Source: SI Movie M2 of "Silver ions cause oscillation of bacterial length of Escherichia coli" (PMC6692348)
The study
The authors film live Escherichia coli exposed to silver ions (Ag+), an antimicrobial, by time-lapse microscopy, and measure the length of individual cells over time.

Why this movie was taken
It is a wide-field view of many Ag+-treated bacteria, from a replicate experiment done on a different day from SI Movie M1. The strain is a K12 derivative, Δhns, carrying a plasmid for H-NS fused to mEos3.2, but no fluorescence is shown: this is phase contrast only, a single grey-scale panel with bacteria dark on a grey background. Cells in growth phase received 60 µM Ag+ (as AgNO3) and were placed on a 1% agarose pad of growth medium with the same Ag+ concentration, in a sealed chamber at room temperature with autofocus. Images were acquired every 8 s for about 12 h; the movie appears to show only a subset of them. The clock at top left is in minutes, from 0 to about 712. Scale bar 10 µm.

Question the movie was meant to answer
What happens to the size and shape of individual bacteria over time in the presence of Ag+, and how do cells in the same field compare?

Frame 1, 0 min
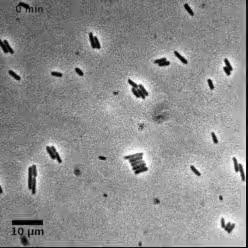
Each rod here is an *Escherichia coli* cell, a pressurised bag of concentrated cytoplasm held in shape by its peptidoglycan wall and outer membrane. In growth medium, such a cell normally lengthens by inserting new wall along its sides, keeps its width nearly constant, and divides at the middle. Its length at any moment therefore reflects wall synthesis, division and the elastic stretch that turgor puts on the envelope. Ag+ could disturb all three: in other work it binds protein thiols, impairs respiratory enzymes, damages membranes and condenses DNA. The movie asks how 60 µM Ag+ changes each cell's length and shape, and whether neighbours under the same dose respond alike.

At the start the cells look structurally intact. They are straight, smooth rods, mostly about 3–5 µm long, with a few of 6–7 µm in the groups. The isolated rods are strongly phase-dark, so their cytoplasm is dense, and no ghosts or bulges are evident. Several cells in the side-by-side stack and the lower-right cluster are already greyer, which overlapping halos or slight tilt could explain as well as thinner cytoplasm. Length varies from cell to cell, as expected of an unsynchronised growing culture. Some lie alone, while others sit in pairs or side-by-side stacks, probably recent sisters or cells brought together during mounting. Silver is already present, but intact outlines cannot show whether metabolism or growth has stopped; that needs later frames.

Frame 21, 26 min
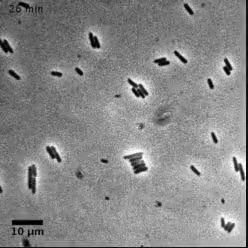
The bacteria are not growing: over 26 minutes no clearly focused rod lengthens visibly, none divides, and the side-by-side stack keeps its cell number and arrangement. In rich medium at room temperature, untreated *E. coli* would probably have gained roughly a tenth to a quarter in length by now, so Ag+ has probably already stalled net envelope expansion. Plausible causes are loss of respiratory energy or thiol-bound enzymes needed for biosynthesis, though cooling and mounting could also cause a lag, and this field has no untreated control.

The stall is not lysis. The cells stay dark, straight and smooth-edged, so they still hold dense cytoplasm and the wall is mechanically intact; smaller ion leaks would not show. Any shortening is too slight to distinguish from flicker. Long and short neighbours behave alike so far. The small specks shift together relative to the cells, which suggests drift of optical dirt, not swimming bacteria.

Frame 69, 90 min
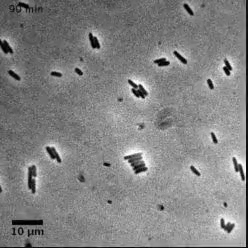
The bacteria remain growth-arrested and keep their size. Over another 64 minutes no focused rod visibly elongates or divides. By 90 minutes an untreated culture in rich medium at room temperature would probably be well into a doubling, so a brief mounting lag is a weaker explanation than Ag+ inhibition.

No cell clearly shrinks either. The long end cell of the side-by-side stack keeps its exposed pole in place to within about 0.1 µm, and the isolated rods hold their lengths to within a few percent, which is no more than focus and pixel flicker produce. Constant length with dark, smooth outlines suggests that the cells have stopped building wall but still hold their bulk cytoplasm and most of the turgor that stretches the envelope. A small ion leak, or a drop in turgor too slight to relax the wall visibly, would go unseen.

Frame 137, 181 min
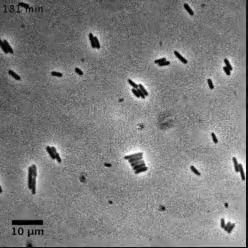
The bacteria remain arrested but structurally intact three hours into Ag+ exposure. No focused rod clearly elongates or divides in these 91 minutes, long enough for substantial growth in an untreated culture, so a mounting lag is now an even weaker explanation. A sustained block on energy supply or biosynthesis by silver probably keeps wall insertion and division off, although arrest alone cannot separate dormant cells from dead ones.

The cells are not deflating. The long end cell of the stack keeps its length and its grey level, and the isolated rods vary only by about the resolution limit. In the lower-left cluster, the gap between two end-to-end cells is less distinct, which could be slight shape change or focus rather than growth. Dark, smooth rods still argue against lysis or major cytoplasmic loss; slow ion leakage remains possible.

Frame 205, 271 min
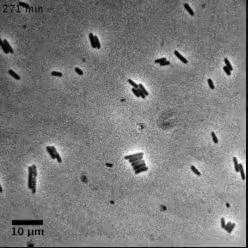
The bacteria stay arrested through four and a half hours of Ag+ exposure: no focused rod clearly elongates, divides or bursts, and every cluster keeps its members and arrangement. This persistence fits a sustained block on energy supply or biosynthesis, since a cell that had cleared or sequestered enough silver to resume wall synthesis should have begun to lengthen. It still cannot tell dormant cells from dead ones.

Length is also nearly constant. The long rod of the lower-left trio may have lost about 2% since the start, but that is within the resolution limit, so turgor loss remains unproven.

Several rods in the stack and the lower-right cluster are still greyer than isolated neighbours, but hardly more so than at the beginning. Their greyness is therefore not a change that has developed during these hours of silver; packing, tilt or a pre-existing difference in density could cause it. The smooth isolated rods remain dark, so they have not lost cytoplasm in bulk.

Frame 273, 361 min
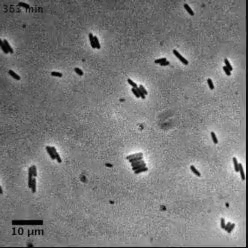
The bacteria now part ways: some lose volume, while at least one has begun to grow. The isolated long rod beside the small upper cluster lengthens from about 5.3 to 6.3 µm, gaining slowly from roughly 300 min and faster by the end, with both poles moving outward. A brief focus change near 290 min makes several rods look longer, but they return to their former length while this one keeps extending. Field-wide arrest has therefore ended: this cell is inserting wall again, so it has probably exported, bound or otherwise survived its silver.

Over the same hour the long end cell of the stack shortens by roughly 10% and turns much paler, starting at about 305–320 min. Its exposed pole retreats while its neighbours stay put. Shortening and paling in the same cell suggest that turgor has fallen and cytoplasmic material is being lost, probably through a silver-damaged envelope. Water loss alone would concentrate the cytoplasm and tend to darken it. The long rod of the lower-left trio also contracts, from about 7 to 6.3 µm, opening gaps in its group, and the outer cell of the central cluster looks slightly shorter and greyer. No cell bursts, so the wall still holds. Most isolated rods barely change.

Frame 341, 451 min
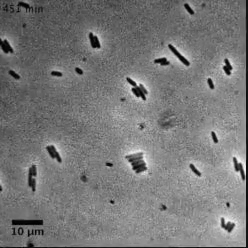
The bacteria have split into growers and non-growers, and there is more than one grower. The long isolated rod beside the small upper cluster extends steadily at both ends from about 6.5 to 9.5 µm at constant width. It must be inserting new sidewall while keeping up turgor and energy supply, with a doubling time of roughly 2.5 hours. No constriction or division is visible at this length, so division probably lags behind elongation, perhaps through stress-induced blockage, though it may simply be late. The isolated rod left of the right-edge pair lengthens by about 15%, whereas a shorter one above that pair stays constant. In the central cluster two dark rods also start to lengthen: the outlying one by about 10%, and the one touching the pale outer cell, whose free end pushes past its neighbours. The cause is probably cell-to-cell variation in silver uptake, efflux or sequestration.

That outer cell becomes markedly paler beside its growing neighbour, which suggests cytoplasmic loss without bursting. The stack's end cell pales further but holds its shortened length of about 5.3 µm. The long rod of the lower-left trio contracts by roughly another 10% and starts to pale, so volume loss is spreading through the group. Most other rods remain arrested and dark.

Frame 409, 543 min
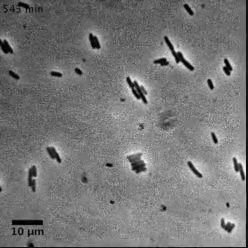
The tolerant cells are now growing and dividing, while their neighbours stay arrested or lose cytoplasm. The long rod beside the small upper cluster elongates to about 12–13 µm as a midcell constriction deepens from roughly 483–498 min. By 529 min its two halves have buckled and begun sliding past each other. They are evidently separate daughters, whose continued growth pushes their new poles together while friction with the pad resists the ends moving apart. Combined length rises from 9.5 to about 16 µm, a doubling time nearer 2 h. The septum machinery therefore works in this cell, so division was delayed, not permanently blocked as I considered earlier.

The rod left of the right-edge pair lengthens by about a third, still undivided. In the central cluster, at least two dark rods elongate beside the pale, non-growing one, so even touching cells differ, probably in silver burden or detoxification. The stack's end cells and one lower-left pair member look paler, which suggests continuing leakage, although clustered halos limit certainty.

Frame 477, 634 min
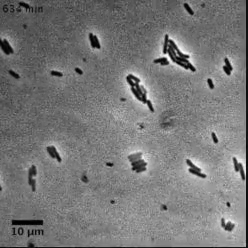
The tolerant cells are founding microcolonies, with growth passed on to their descendants, while arrested neighbours stay as they were. In the upper lineage, both daughters divide, one by about 553–574 min and the other by about 603 min. Their offspring slide alongside each other into a curved bundle. At least four cells are present, and their combined length has nearly doubled from 16 µm, again in roughly 2 h. The rod left of the right-edge pair kinks at midcell near 580–589 min, and its two halves then slide side by side. In the central cluster, the rod touching the pale cell also appears to divide, with a midcell gap near 562–581 min; growing rods then push against one another and bend around the pale cell, and by 634 min another gap separates a daughter at the lower end.

Repeated division suggests lasting tolerance, perhaps helped as growth dilutes bound silver. Local silver depletion alone is a weaker explanation: the pale cell and the small cluster beside the upper lineage do not grow, though they may already be dead. In the stack, paling now clearly involves the second cell inward, which loses contrast as the end cell did some three hours before, while the far side of the stack stays dark. Cells packed together thus fail one at a time, consistent with leakage that begins at a different moment in each, and still without bursting.

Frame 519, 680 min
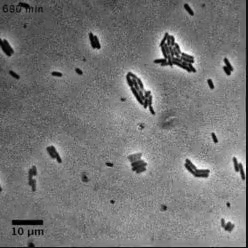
The tolerant lineages keep multiplying, and their descendants grow and divide in contact with cells that remain arrested. In the upper lineage, cells lengthen, separate into shorter daughters and slide sideways, turning a loose bundle into a packed patch of about ten or more cells. It pushes against the small neighbouring cluster by about 662 min, yet that cluster's exposed rod does not lengthen, so living beside active growers has not rescued it.

The two daughters left of the right-edge pair grow together, then both bend near midcell from about 653 min into a parallel V. This suggests nearly synchronous division, as expected of sisters with similar size and probably similar silver burden, although septa are not resolved. In the central cluster, the daughter at the lower end kinks and splits near 684 min, and its inner half slides up beside its neighbour. Another elongating rod closes around the pale cell, which is traceable until about 668 min and then no longer distinct; it may be covered or squeezed, so its loss of contrast is not evidence of lysis. Most isolated rods stay dark and unchanged.

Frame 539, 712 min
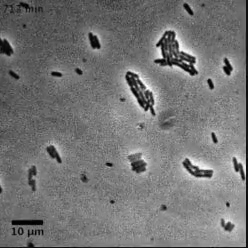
The tolerant lineages are still expanding at the end of the movie, while most neighbours remain arrested after nearly 12 h in the same silver. In the upper lineage, elongating cells push the patch's two arms outward, and one rod at the far edge pivots away from the bundle, as expected when growing cells press on neighbours that adhere only partly to the pad. The exposed rod of the small cluster beneath it still does not lengthen.

The V-shaped group's arms lengthen, and one inner cell buckles out at the bend with its end offset from its partner. This supports the earlier inferred divisions, making at least four cells. The central microcolony grows too: its covered area rises by roughly 15% in under half an hour, about the pace of a 2 h doubling, with its pale cell still hidden.

Isolated rods stay dark and constant in length, and the stack's end cells stay pale without bursting, the outermost now only about 4.6 µm long. Under the same silver, then, sister-sized neighbours have reached divergent fates: growth after a long delay, intact arrest, or probable leakage with shrinkage. Heritable resistance and temporary tolerance cannot be separated here.

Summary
*E. coli* lengthens by inserting wall against turgor, powered by metabolism that Ag+ can poison. Until about 271 min, in 60 µM Ag+, no clearly focused cell visibly grew, divided or measurably shrank, and isolated cells stayed dark and intact.

Fates then diverged within about an hour. From roughly 305–320 min the stack's end cell shortened and paled, probably through lost turgor and leaking cytoplasm; it went from about 6 to 4.6 µm by the end. The next cell inward paled mainly after 420 min. The long rod of the lower-left trio contracted from about 7 to 5.2 µm and paled. No cell visibly burst.

At least four founders among roughly 40 cells escaped arrest. One rod began lengthening at about 300 min and divided by 529 min; its doubling time was about 2.5 h at first and near 2 h later. Two rods in the central cluster and one at right began lengthening by about 450 min. Three groups of growing cells expanded until the movie ended at about 717 min. Most other cells stayed dark and unchanged, but two isolated rods at left shortened by roughly 10–15% after about 350 min.

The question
The movie answers partly. Size follows three courses in the same field: shortening, usually with paling, after some five hours at constant length (stack, lower-left trio and a few others), little or no change (most isolated rods), and elongation with division after hours of arrest (upper, central and right-hand groups). Arrested and shrinking cells remain rod-shaped, without evident bulging or bursting, and growers keep a roughly constant width.

The divergence is clear. Shrinkage is clear in several cells, but elsewhere it lies near the resolution limit, and packed halos blur cell ends. In the companion Movie M1, the same kind of experiment on another day, several cells also shortened or paled but no cell clearly grew in a similar time, so escape does not occur in every field. Without an untreated control, this movie alone cannot prove that Ag+ causes either the arrest or the shrinkage.

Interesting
1. Growth resumes hours late, then proceeds through successive divisions about 2 h apart. This resembles bulk cultures, in which silver near the inhibitory dose gave lags of 9 or 17 h before growth (PMC4699211), and in which delayed growth was explained by regrowth of the few survivors of early killing (PMC13340094). Founders may have detoxified or exported silver. Mutation is possible, but in one study full endogenous resistance took six days and needed two mutations, in *ompR* and *cusS* (PMC4356207), so four independent mutants here seem unlikely. The delay is certain; the cause is not. Re-expose progeny to fresh Ag+, sequence them, and image a silver-responsive efflux reporter such as a *cus* promoter. Compare with *hns*+ cells, since losing H-NS or varying plasmid dose might alter tolerance.

2. In the central cluster, a cell pales while touching cells grow. This favours differences between cells over local silver depletion, though the pale cell may have died first. I am fairly confident of the contrast. Single-cell silver measurement, with viability dye, would test it.

3. Shortening accompanies paling in several grouped cells, begins abruptly after hours of stability, and in the stack reaches the end cell first and its neighbour later. Solute loss with turgor collapse is likely, but halos and tilt limit certainty. Quantitative phase imaging of dry mass, membrane-potential and permeability dyes, and osmotic shock would separate water loss from cytoplasmic leakage.

